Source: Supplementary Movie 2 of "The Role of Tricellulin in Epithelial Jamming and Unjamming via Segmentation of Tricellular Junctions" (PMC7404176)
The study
The authors grow sheets of MDCK (dog kidney epithelial) cells, follow how the cells move and change shape as the sheet matures, and build image-analysis software that scores tricellular tight junctions, the contacts where three cells meet. They also apply it to wounded sheets and to sheets in media of altered osmolarity.

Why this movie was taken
It is part of the basic description of two MDCK type II strains, wild type (Movie 1) and PM-YFP (this movie). PM-YFP cells stably express yellow fluorescent protein at the plasma membrane, but this is a single-panel greyscale transmitted-light movie, so no fluorescent marker is shown. Cells were seeded sparsely (about 100 cells per mm²) on fibronectin-coated glass, with no drug or wound described. The legend states 120 h of culture. The methods give a 20x objective and one image every 20 min, but 185 frames (about 72 distinct) do not fit that interval, so the time per frame is unsure. No clock or scale bar is visible in the frames supplied.

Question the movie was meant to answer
How do the movement and crowding of PM-YFP cells change, if at all, over days in culture?

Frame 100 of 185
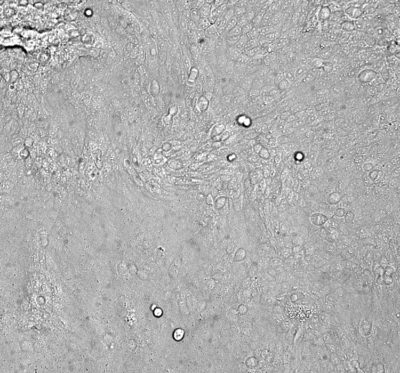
MDCK cells, a dog kidney epithelial line, are building a sheet on fibronectin. They grip this matrix through integrins and crawl with actin-driven protrusions, while E-cadherin joins neighbours and tight junctions seal the gaps between them. Where three cells meet, tricellulin helps close the corner. In MDCK cultures generally, division packs the sheet, cells become smaller and taller, and crowding slows their movement. The movie asks whether the PM-YFP strain follows that course; its contrast comes from transmitted light, so neither the membrane YFP nor the junctions are reported directly.

A Day 4 card has just passed. Since the scattered, spindle-shaped cells of day 1, and the nearly continuous sheet of day 3, the culture has covered most of the glass, though unevenly. In the centre, elongated cells lie side by side in a curved band, suggesting aligned, collective movement or stretching, though one frame cannot show motion. Beside them, the smooth area is probably very flat, spread cells, but bare substrate is possible. Scattered cells have rounded up within the sheet, some perhaps in mitosis, so growth may be continuing. The smaller, strongly refractile spheres are more likely dead, extruded or loosely attached cells. The ragged, high-contrast ridge at one corner could be piled-up or detaching cells; later frames should help decide.

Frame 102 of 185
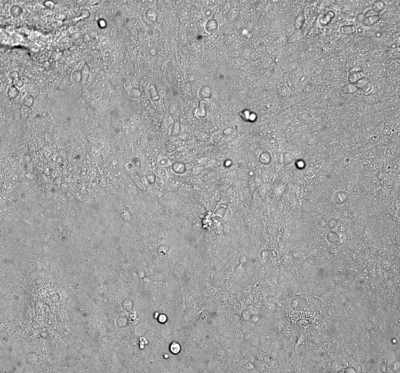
The sheet is still adding cells by division while losing a few to probable death. Just above the aligned band, a rounded cell with a line across it, most likely chromosomes on the metaphase plate, pinches into a dumbbell one frame later. It is then replaced by two faint, spreading daughters, as expected when a cleavage furrow closes and the cells re-adhere. Two neighbours round up and now show their own plates, so the earlier "perhaps in mitosis" can be firmed up. That pace suits an interval of tens of minutes.

Below the band, a cell abruptly becomes dark and ragged with thin radiating strands, then contracts into a lobed clump. This is probably apoptotic blebbing, with retraction fibres or tugged neighbours making the strands. The long-lived refractile spheres neither divide nor spread, fitting dead or loose cells.

The band's outlines have softened, perhaps as its cells flatten. Rounded cells now in the smooth area favour a thin sheet over bare glass.

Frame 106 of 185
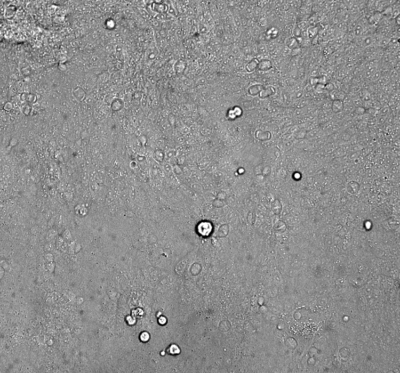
Division now dominates the sheet, with death continuing alongside. To the right of the old band, one cell holds its metaphase plate for three frames, then pinches and separates into two daughters. Another, up the sheet, shows a plate and one frame later two chromosome bars at opposite ends of a barrel-shaped cell, the mark of anaphase as spindle forces pull sister chromatids apart. The holding time varies, probably while the spindle checkpoint waits for every kinetochore to attach; the split itself is fast. One spindle-shaped cell keeps tapered ends at metaphase, so rounding is incomplete, perhaps because adhesions persist. Two adjacent pairs show plates together, possibly sisters still in step.

The lobed dying cell becomes a large, bright, speckled sphere within one frame and then barely moves, suggesting it has lifted off the sheet, perhaps by extrusion, or swollen as its membrane failed. Lower down, another lobed clump smooths into a sphere and ragged cells become refractile, supporting a dead-cell origin for some earlier spheres. Abundant mitoses indicate that crowding has not yet stopped growth.

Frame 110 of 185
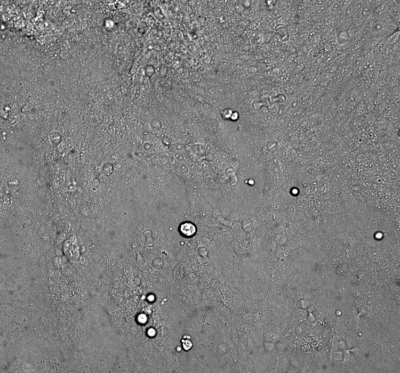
Neighbouring cells are now completing mitosis almost in step. Right of the large sphere, the two cells that showed metaphase plates both pinch by the next frame, then flatten as daughters. Up the sheet, another adjacent pair shows plates and is cleaving together by the last frame. This strengthens, without proving, the idea that they are sisters from one earlier division whose cycles have not drifted apart. Left of the sphere, a rounded cell keeps its plate for two frames before elongating and pinching, again a slow hold and a fast split.

The large dead cell, previously described as barely moving, drifts steadily sideways, while other spheres take different paths and a nearby speck stays put. Stage drift is therefore unlikely; the moving sheet is probably carrying or nudging them, so crowding has not stopped motion. Beside the corner ridge, the sheet grows coarser and more granular, perhaps where cells are compacting or piling up, though a local focus change is possible. Lower down, the ragged clumps resolve into smooth spheres, probably late-stage death.

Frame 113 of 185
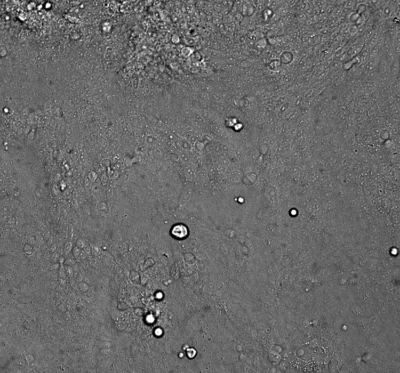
Mitosis remains brisk across the sheet, so density is still rising. Toward the lower right, one cell carries a metaphase plate, shows two separated chromosome bars a frame later, and has nearly faded into the sheet by the next, as daughters do when they re-adhere and flatten. Of the rounded cells left of the centre, one elongates and pinches a frame before its neighbour, so adjacent mitoses are only loosely in step.

The three dead spheres below move together, keeping their spacing, while the large one drifts the opposite way and others travel downward. Coherent local motion favours transport by the cells beneath, perhaps with opposing flows, although spheres stuck to one another would also move as a group.

The corner ridge now shows separate, dark-rimmed spheres, favouring cell death or shedding there. The coarse patch beside it has gained contrast and rounded cells, strengthening the case for local compaction or piling up, though not proving it without depth information.

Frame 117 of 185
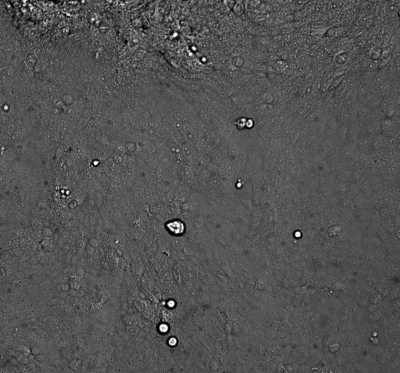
The sheet keeps dividing while dead cells collect on top of it. Left of the large dead cell, a rounded cell shows a metaphase plate, becomes barrel-shaped with dark bars at opposite ends a frame later, then flattens almost out of view. Beside the three spheres, another goes from round to dumbbell to nearly invisible, again a fast split and re-spreading.

The large dead cell has been drawn from a sphere into a teardrop over several frames. A free-floating cell should stay round, so it is probably still tethered to the sheet, weakening the idea of complete lift-off; collapse of a failing membrane is the alternative. At the left, a lobed clump has broken into several small bright bodies, fitting late apoptotic fragmentation.

The three spheres still travel together, while others move up, down or sideways around a stationary speck, so local transport persists despite crowding. The coarse patch now bears separate refractile spheres and streaks along its margin, suggesting cell shedding and perhaps tension in neighbouring cells.

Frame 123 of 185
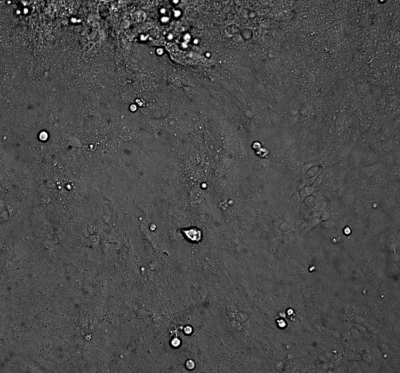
Cell loss has accelerated while division continues, so the sheet is now shedding as well as adding cells. New clusters of small bright bodies appear in several places, most likely apoptotic fragments. Above the large dead cell, a granular patch condenses into a cluster and then a single sphere; at the far left, a ragged cell becomes a smooth oval and then a refractile sphere within two frames. In MDCK sheets generally, neighbours squeeze out dying or crowded cells with a contractile actomyosin ring. Crowding may be driving the loss here, but long-culture stress could too.

Spheres multiply most around the coarse patch, whose margin sharpens into a dark lip, perhaps a fold or lifting edge.

Below the large dead cell, two neighbours show metaphase plates and then elongate, so mitosis persists.

The three spheres' spacing now changes, making firm attachment to one another less likely. The large cell moves right with its tip trailing, consistent with a tether.

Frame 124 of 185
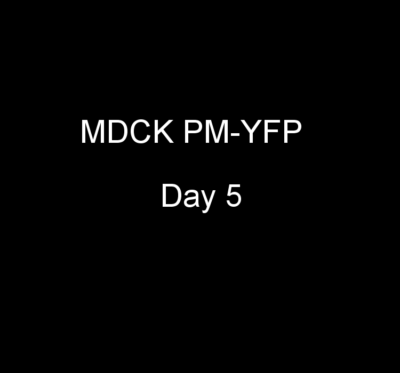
No cells are visible in this frame: a title card reading "Day 5" interrupts the recording, so nothing can be said about the sheet's behaviour at this moment. It ends the section that opened with the Day 4 card, so the dividing, shedding sheet followed so far is the day-4 culture, and the sheet shown next should be older. Each day is a separate run of images; unseen hours, and perhaps a new field, may separate the last frame from the next.

In MDCK cultures generally, crowding after confluence slows migration (one crowding study saw cell speed fall from about 70 h; PMC13663687), while continued divisions make cells smaller until proliferation falls. During day 4 itself the faint texture of the sheet showed no such slowing; neighbouring patches shifted relative to one another as much at the end as at the start. If PM-YFP cells follow the usual course, day 5 should show fewer metaphase plates and less relative motion. Fewer spheres alone would prove little, since a medium change could wash them away.

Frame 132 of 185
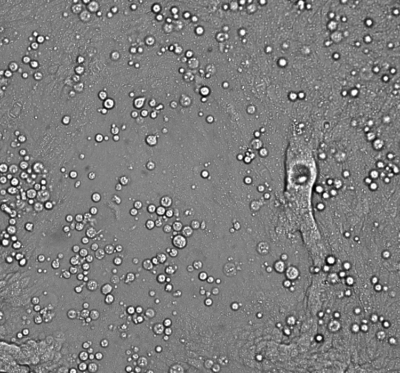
By day 5 the culture carries far more dead or shed material than before the card, so cell loss has outpaced its clearance. Refractile spheres of many sizes, often mottled and clustered with tiny bodies, are probably dead cells and apoptotic fragments. MDCK cells generally extrude dying or crowded neighbours apically, and exhausted medium could add to the toll. The spheres' abundance argues against a thorough wash during the gap.

Division has not stopped, however. Next to the very large cell, a thin, spindle-shaped cell carries a short, straight bar across its middle between two faint curved edges, most likely chromosomes on a metaphase plate. The cell has hardly rounded, unlike most dividing cells of day 4, so mitoses in so flat a layer are easy to miss. It also shows that at least this smooth area is a living sheet; the emptier centre, with faint striations but almost no cell borders, is probably the same.

One very large, elongated cell stands out, with a distinct oval nucleus or vacuole and a long tapering process. It may be polyploid or senescent, or stretched over the sheet. Whether migration has slowed needs the next frames.

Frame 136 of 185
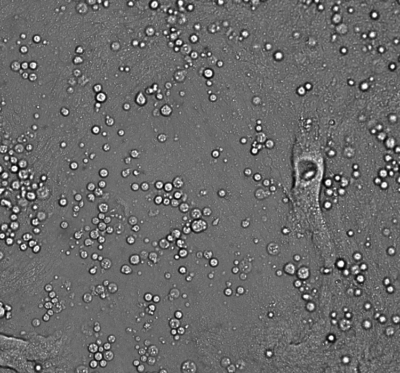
A cell of the day-5 layer completes division. Beside the large cell, the thin, spindle-shaped cell keeps its metaphase plate for three frames, then shows two parallel chromosome bars well apart as sister chromatids separate at anaphase. One frame later only two faint, flat daughters remain. It divides with little rounding, presumably because adhesion holds it spread or a thin layer hardly confines it.

The layer is also still moving. Most of the first upward-and-rightward step is shared by the whole field, large cell included, and is probably a stage shift. Afterwards paths diverge: dead spheres in the lower centre keep climbing, while the teardrop-shaped one above them swings left and returns as a nearby sphere closes in on it. The faint granules of the layer move much as the nearby dead cells do, so cells beneath are probably carrying the debris; fluid flow alone would not move both.

The large cell stays in place relative to its neighbouring spheres, but its edges soften and its tapering process fades, probably as its cytoplasm flattens by renewed adhesion. The bright body in its oval compartment lengthens gradually, which could be a nucleolus in a turning nucleus or material inside a vacuole. The corner fold smooths from lobed to straighter-edged, suggesting flattening or tension.

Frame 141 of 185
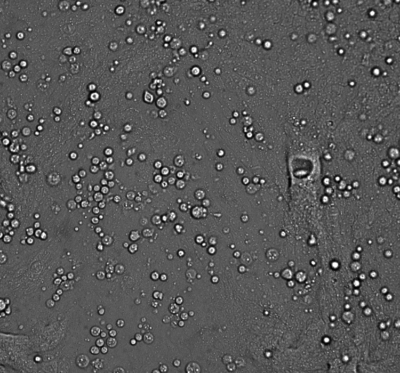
The day-5 layer is still moving, and it deforms locally rather than sliding as one sheet. Dead spheres left of centre travel upward, while those above and right of centre move up and left. At the left edge the dense cluster opens into two groups because its upper part climbs faster. Nearer the large cell, a compact cluster is drawn into a slanting string. The corner fold stays nearly fixed, so stage drift cannot explain this. The layer's own faint texture shows similar unequal motion, so crawling or stretching by cells beneath is the likely cause, though fluid flow could add to the debris paths.

Faint parallel striations and a nucleus-like oval at the left favour very flat cells beneath the debris there.

A second cell may be dividing: just beyond the large cell's fading process, a faint, narrow cell develops a straight bar across its width over the last frames, probably a metaphase plate.

The large cell's lower process fades further, consistent with continued flattening. Its inner compartment becomes boxier and the bright body swings unevenly to lie crosswise, which fits nuclear turning or movement inside a vacuole. Movement and occasional division therefore persist together.

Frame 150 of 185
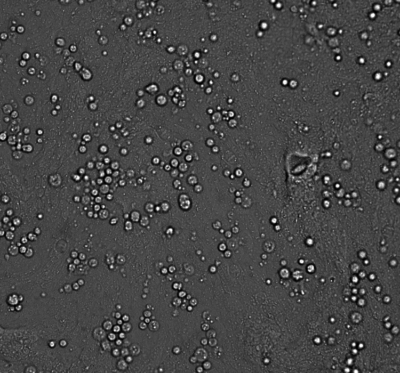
The day-5 layer continues to deform locally, and now gathers dead cells as well as stretching groups apart. The slanting string near the large cell moves left and folds back into a compact cluster over several frames, while spheres left of centre and near the bottom pack into tighter rafts. The large mottled body turns gradually from crosswise to upright as it travels. Spheres beside the large cell barely move, so drift of the whole field cannot explain this. The layer's faint texture creeps inward from both sides in the lower part of the field, so tissue flow probably helps the gathering, although sticky dead cells could also collect by mutual adhesion or in fluid swirls.

Faint striations now show in the previously smooth centre, favouring very thin cells over bare glass. Creases at the lower left and lower right soften, probably as cells flatten, unless focus shifted.

Beside the large cell, the barred cell becomes two joined bright bodies in one frame and then fades, so it probably divided; this cell is less clear than the first division.

In the large cell, the boxy compartment narrows towards a triangle and its bright body tilts, suggesting a deforming nucleus or shrinking vacuole.

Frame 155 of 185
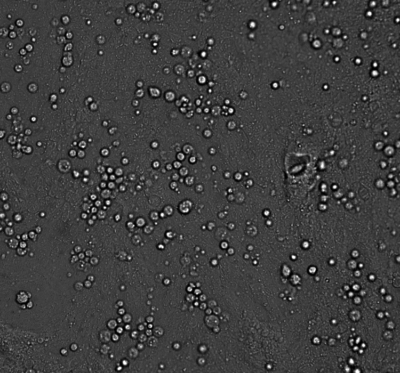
The day-5 layer is still deforming, and the gathering of dead cells continues along converging paths. In the upper middle, an angular dead cell, a sphere and two separate clusters close up step by step into one nearly continuous chain. Near the bottom, two neighbouring groups join into a slanting string, and two others merge. Bodies above and right of the chain move left, while many at the left move up or right, and those beside the large cell shift much less. The layer's texture shows a similar inward movement, favouring converging tissue flow or local contraction beneath, although debris follows it only partly and fluid movement or adhesion between dead cells can add to it. The dense raft left of centre instead narrows at its waist, so some groups are still being stretched.

Across day 5 neighbouring patches of the layer have moved relative to one another by about half as much per image as on day 4, the first sign of slowing. This assumes the same interval between images, and the fields differ.

The large cell's compartment and bright body hold nearly steady, but the granular cytoplasm below becomes a clearer taper. This weakens my idea of continued flattening; the cell may be retracting slightly, unless focus shifted. I see no clear metaphase plate or furrow in these last frames.

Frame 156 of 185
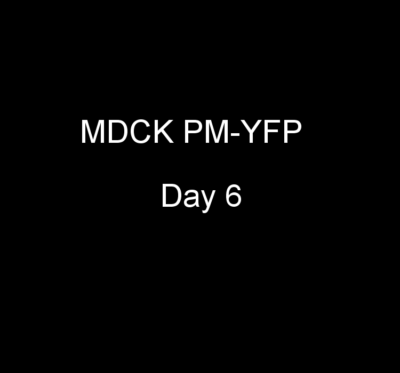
No cells are visible here: a card reading "Day 6" closes the day-5 section, so the sheet's behaviour at this moment is unknown. Unseen hours, and perhaps another field, may again lie between sections.

Day 5 ended with dead cells still being gathered and pulled apart over a moving layer. I saw one clear and one probable division in it, against several at a time on day 4. Division therefore looked rarer but not absent, and movement slower but not stopped. In MDCK sheets generally, crowding suppresses both, and cells become smaller and taller as they pack. If that continues, day 6 should show still less relative motion in the layer, and neighbouring bodies should keep their spacing. Continued unequal paths would suggest a layer still thin and mobile, or fluid flow. Visible living-cell borders would separate these better than debris counts.

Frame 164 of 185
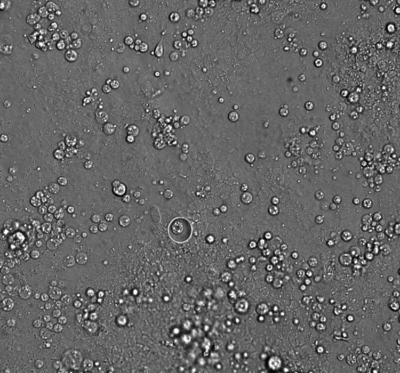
By day 6 the culture still carries a heavy load of dead or shed cells, so loss has continued to outrun clearance. Mottled spheres and clusters of tiny bodies, probably apoptotic fragments, lie over most of the field, and no cell shows a clear metaphase plate or furrow. That fits suppressed division, though debris could hide mitoses, and flat dividing cells are faint.

Between the clusters living-cell borders remain almost invisible, so the layer there is probably very thin or tightly sealed, with little relief to give contrast. The granular areas at upper right and bottom centre may hold compacted cells. Blurred spheres at bottom centre sit out of the focal plane, perhaps on a raised pile or on a dome, which MDCK sheets generally form by pumping fluid beneath themselves.

Near the centre, a smooth, thin-rimmed sphere encloses an off-centre granular body, probably a swollen dying cell or a vacuole holding debris. Near the top lies a teardrop-shaped cell with a long tail ending in a small bright body. Neither the large cell nor the corner fold of day 5 can be found, so this is probably a different field. Whether motion has slowed cannot be judged from one frame.

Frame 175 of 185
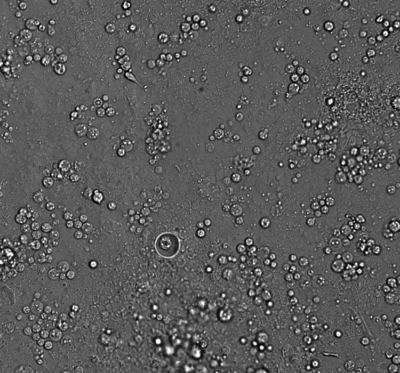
On day 6 the layer is quieter but has not stopped. Apart from shared shifts of the whole field, its faint texture now moves from place to place by only about half as much per image as on day 5, as expected if crowding, or failing health, is slowing the cells. The one large jump is shared by the whole field and mostly reversed over the next three frames, so it is almost certainly the stage. Dead cells still change spacing: left of the smooth sphere, scattered pale bodies gather into a loose cluster, while the denser cluster above lengthens and separates from the sphere. Their paths follow the layer beneath less closely than on day 5, so fluid movement or sticking between dead cells may contribute more.

The teardrop-shaped cell swings through about three-eighths of a turn, from tail up to tail pointing down and right, as its body joins the end of a nearby group of spheres. The tail's end travels too, so it is not fixed to one point of the sheet.

The smooth sphere keeps its size and off-centre contents, favouring a stable swollen remnant or vacuole over one close to bursting. A nearby dead cell becomes lobed and ragged, so breakdown continues. The blurred pile at the bottom stays out of focus and broadly follows the smooth sphere, supporting a raised region. I see no clear mitosis, though debris limits detection.

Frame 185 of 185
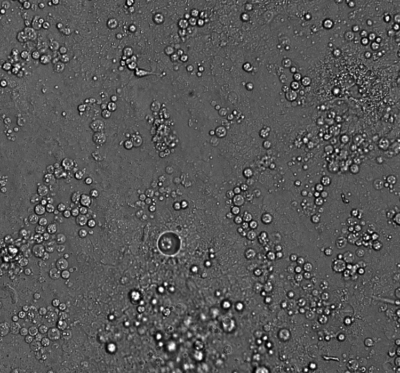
The day-6 layer moves no faster than before, and dead cells are still being rearranged over it, some now like loose material in fluid. Right of the smooth sphere, scattered bodies gather stepwise into a curved chain, as slow carriage by the layer would allow, yet a few neighbours vanish from their places between frames, and a pair appears above the sphere only at the end. Such jumps suggest floating or settling cells, so individual debris paths are a poor guide to tissue motion here; the layer's own faint texture is a better one.

The smooth sphere barely moves and gains faint spikes along its lower rim, perhaps folds in a layer gripping it. Bright spheres collect around the still-blurred pile. The teardrop cell, its body still attached to the same group, swings partly back until its tail points sideways, so it rocks rather than turning steadily. Near it a faint oval outline with a bright body inside appears for about three frames and is gone in the next; this could be a cell rounding or dying, but it shows no plate or furrow. At the left, the ragged dead cell rounds into a sphere and joins a cluster.

No clear mitosis appears. The movie ends with a layer that has slowed since day 4 and divides rarely if at all, but whose cell borders are too faint to show whether it is tightly packed.

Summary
MDCK cells grip fibronectin, crawl with actin-driven protrusions and join into a sheet that grows by division and loses dying cells. Cards divide the movie into days 1–6, probably with unseen hours and changes of field between them. My notes cover frames 100–185; I checked the earlier days only in outline.

On days 1 and 2 (frames 9–59) scattered, spindle-shaped cells with long processes left much glass bare. By day 3 (68–91) they formed a nearly continuous sheet with many rounded cells. On day 4 (100–123) cells rounded up, formed metaphase plates, split and flattened back into the sheet. Others blebbed, fragmented or became refractile spheres, and loss rose by frame 123 while division continued.

On day 5 (132–155) dead or shed cells covered a thin layer that was still moving and gathering them into rafts and chains. One flat cell clearly divided (132–136) and another probably did (139–143). On day 6 (164–185) the heavy load persisted, the layer moved less and I saw no clear mitosis. Crowding, spent medium or both could suppress division and promote death; the movie cannot separate these. Junctions and tricellulin were never visible directly.

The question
Partly. Movement falls with age. The faint texture between dead cells shows neighbouring patches shifting relative to one another by about 1.8, 0.9 and 0.4 pixels per image on days 4, 5 and 6, roughly halving each day, if the interval is constant. Within day 4 there was no slowing. This fits the slowing of MDCK sheets with crowding (PMC13663687), but poor health could also slow them. Division is conspicuous on day 4, rarer on day 5 and not seen on day 6, although debris and flat mitoses make it easy to miss. Crowding after day 4 cannot be measured because living borders are nearly invisible; dead-cell abundance is not cell density. The wild-type movie also slows from day 4 to day 6, but by then much of its field is a clear cobblestone of small packed cells with fewer dead ones. In these fields, PM-YFP therefore shows slowing without the visible packing of wild type. One movie per strain, different fields and uncertain timing prevent a firm strain comparison or true rates.

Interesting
First, a day-5 cell held its plate and separated its chromosomes while staying spread (132–136), unlike day 4's rounded mitoses. MDCK cells generally round up against their neighbours using actomyosin and pressure (PMC4696517). The division is clear; why it stayed flat is not. Low confinement, strong adhesion or a weak cortex are possible, and confocal height measurements with a myosin reporter would help.

Second, day 5's large cell held a changing compartment with a moving bright body (132–155), and day 6 showed a smooth sphere around granular contents (164–185). These could be a deforming nucleus, a vacuole, a swollen dead cell or an engulfed neighbour. I have low confidence in any identity, or in a link between them. Confocal imaging of PM-YFP with DNA and LAMP1 labels would help.

Third, dead cells gathered into chains and rafts (150–185). On day 5 they moved partly with the layer beneath (correlation about 0.5–0.65), which crept inward in the lower field (141–150); on day 6 the link was weaker (about 0.3). Tissue flow therefore probably contributes, with fluid swirls or mutual adhesion adding to it. Tracking labelled living nuclei alongside inert floating beads, with and without a myosin inhibitor, would separate them.

